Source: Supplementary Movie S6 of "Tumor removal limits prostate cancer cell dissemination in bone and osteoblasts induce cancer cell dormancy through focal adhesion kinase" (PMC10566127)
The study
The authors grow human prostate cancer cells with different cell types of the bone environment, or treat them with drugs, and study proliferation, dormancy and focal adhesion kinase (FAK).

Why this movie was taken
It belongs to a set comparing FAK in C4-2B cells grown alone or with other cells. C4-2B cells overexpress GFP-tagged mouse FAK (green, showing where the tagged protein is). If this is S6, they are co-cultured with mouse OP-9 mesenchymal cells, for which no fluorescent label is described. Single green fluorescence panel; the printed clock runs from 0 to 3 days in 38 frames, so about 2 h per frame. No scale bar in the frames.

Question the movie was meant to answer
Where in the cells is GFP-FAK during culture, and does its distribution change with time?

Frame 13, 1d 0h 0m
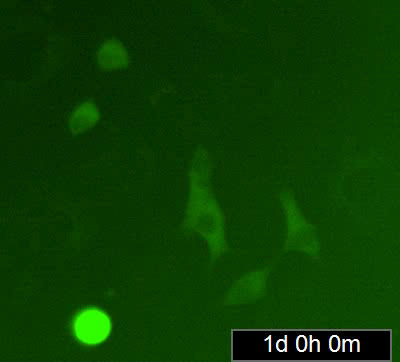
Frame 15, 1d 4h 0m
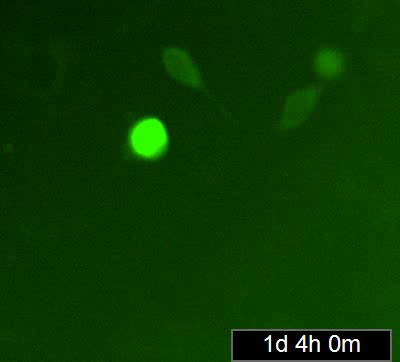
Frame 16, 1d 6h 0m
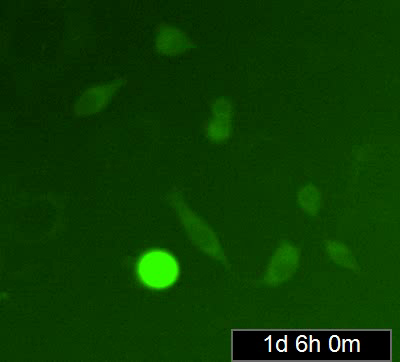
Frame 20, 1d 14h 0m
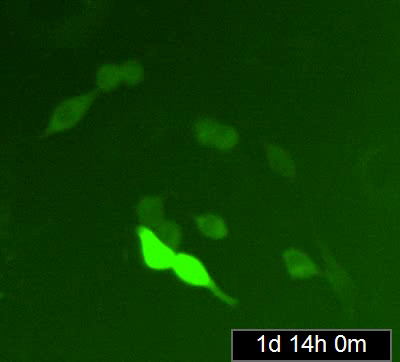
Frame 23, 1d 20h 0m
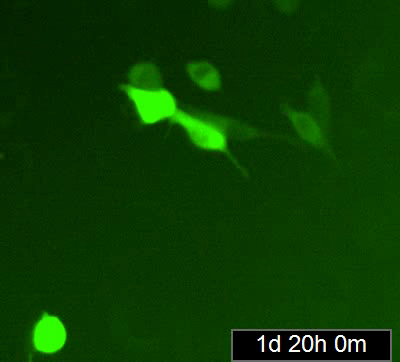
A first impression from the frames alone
Fast, apparently reductive divisions: one oversized cell gives about eight smaller, less saturated cells in about 40 h. Seen: the founder widens before division, and its probable descendants become visibly smaller and progressively less saturated, so dark nuclei emerge. Probable intervals are about 14–18 h for its daughters and about 14–22 h for the next generation. Inference: the lineage may be dividing faster than it grows, as an enlarged or polyploid cell returning to normal size might, or cells may share out a GFP-FAK pool made earlier rather than keep making it at the same rate. The loss of saturation could therefore be dilution or simply thinner cells, and bloom inflates the founder's size.

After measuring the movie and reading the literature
Bright cancer cell's descendants shrink; cause unproven
In one movie a single very bright prostate cancer cell gave six certain, probably eight, smaller descendants in about 40 hours, but overexposure makes its starting size uncertain and one undivided neighbour also faded, so a special shrinking-division programme is not shown.

What cannot be tested comes first: the movie has no DNA marker, no unclipped exposure and no true volume, so the cause of the shrinkage is open. Everything below concerns one founder in one movie.

The divisions are seen. The brightest cell splits at 32 h; its left daughter divides at 46-48 h, its right daughter at 48-50 h, and the two left granddaughters at 62 and 64 h. Five divisions are resolved, all binary, giving six certain descendants; a clump at 72 h probably makes eight. The right granddaughters wait at least 20 h.

The descendants are smaller, and growth lags number: a crude volume proxy rises about 2.1-fold from one cell to six and stays flat from 58 to 68 h. This supports the reader's weaker suggestion that the lineage divides faster than it grows, but glare, flattening and a change of threshold all affect it.

How oversized the founder was is uncertain. A clipped-sphere fit makes it 1.06-1.24 times the volume of one unsaturated neighbour about to divide. Using that neighbour's outline instead gives 1.4-1.65, and two dim cells give 1.5-1.8. In the cells-alone movie, outline area hardly changed when saturation was lost, which speaks against a large glare effect, although those cells were dividing and spreading.

Fading is not tied cleanly to division. One undivided neighbour brightened until 54 h and then lost about a third of its signal by 66 h, though its identity across one step is only probable. Another neighbour did not fade from 58 to 66 h, so fading is not culture-wide. The lineage's clipped signal rose from 238 to 511 before falling to 402, so sharing an old pool is unlikely to be the main cause; the line is a selected lentiviral population.

Loss of saturation with division appears in one of three other 3-day movies, and in another a bright lineage divides and stays saturated.

The paper uses these movies for FAK localisation and plots population confluence, about 6-8 fold in three days with or without OP-9. I infer a doubling time of about a day, so the left branch is fast but not extraordinary. Enlarged mammalian cells are known to correct size without doubling (PMC6095894). My reading is ordinary proliferation exaggerated by overexposure (0.6), with modest size correction the main rival (0.3). Polyploid reduction has no direct support.

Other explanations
1. Size correction: a late-dividing, moderately enlarged cell whose progeny cycle faster than they grow. For: growth lags count (about 2.1-fold for 6 cells), 14-18 h L-branch cycles, at least 32 h before the first division. Against: excess size depends on the reference (1.06 to 1.8), area-based volume changes with bloom, flattening and threshold, one lineage. About 0.3.
2. Polyploid cell with reductive divisions. For: F round in frames 12-16 and a small bright fragment at frame 17. Against: F also rounds at f1, 2, 5 and 9 without dividing; resolved splits are binary. No DNA label, so untested rather than excluded. About 0.05.
3. Sharing of an old GFP-FAK pool as the main cause. For: late lineage sum falls 511 to 402 as cells divide. Against: clipped sum rises 238 to 511 before that; stable selected lentiviral population; undivided M fades. About 0.05.
Separately, I put the chance of some lineage mis-assignment at about 0.1; stage jumps fall at frames 22-23, 25-26 and 29-30, and 25-26 coincides with the R division.

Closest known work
PMC6095894 (opened), the nearest: single-cell volumes show near-adder behaviour, and artificially enlarged HeLa cells keep a minimum G1 and add less by growing more slowly. Same: large cells need not double before dividing, so size falls over generations. Differs: measured volume, many cells, no C4-2B. Left as new: only one uncontrolled C4-2B lineage.
PMC11810107 (opened): oversized cells slow net growth through protein degradation. Differs: no such lineage.
PMC11199982 (abstract only): review of depolyploidisation; no ploidy was measured here.
PMC10338627 (abstract only): enlarged polyaneuploid cells described as non-dividing; this founder divides.
PMC6683182 (abstract only): luciferase reporter level in C4-2B changes in co-culture, apart from cell number.

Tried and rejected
Fixed threshold of 130 for late frames: under-segments small dim cells, replaced by bg+40 with neighbour seeds. Red and blue as unsaturated copies of green: red clips with green. Mitotic arrest from rounding in frames 12-16: not accepted, since the cell rounds earlier without dividing. Fit at f13 degenerate (peak 1758, R 13.2). Fixed-box sums for frames 28-29 invalid because of stage jumps. First radial-fit script crashed after three fits; frame 36 segmentation failed. Frame 38 duplicates frame 37. My first version said oversize is mostly glare; withdrawn as too strong.

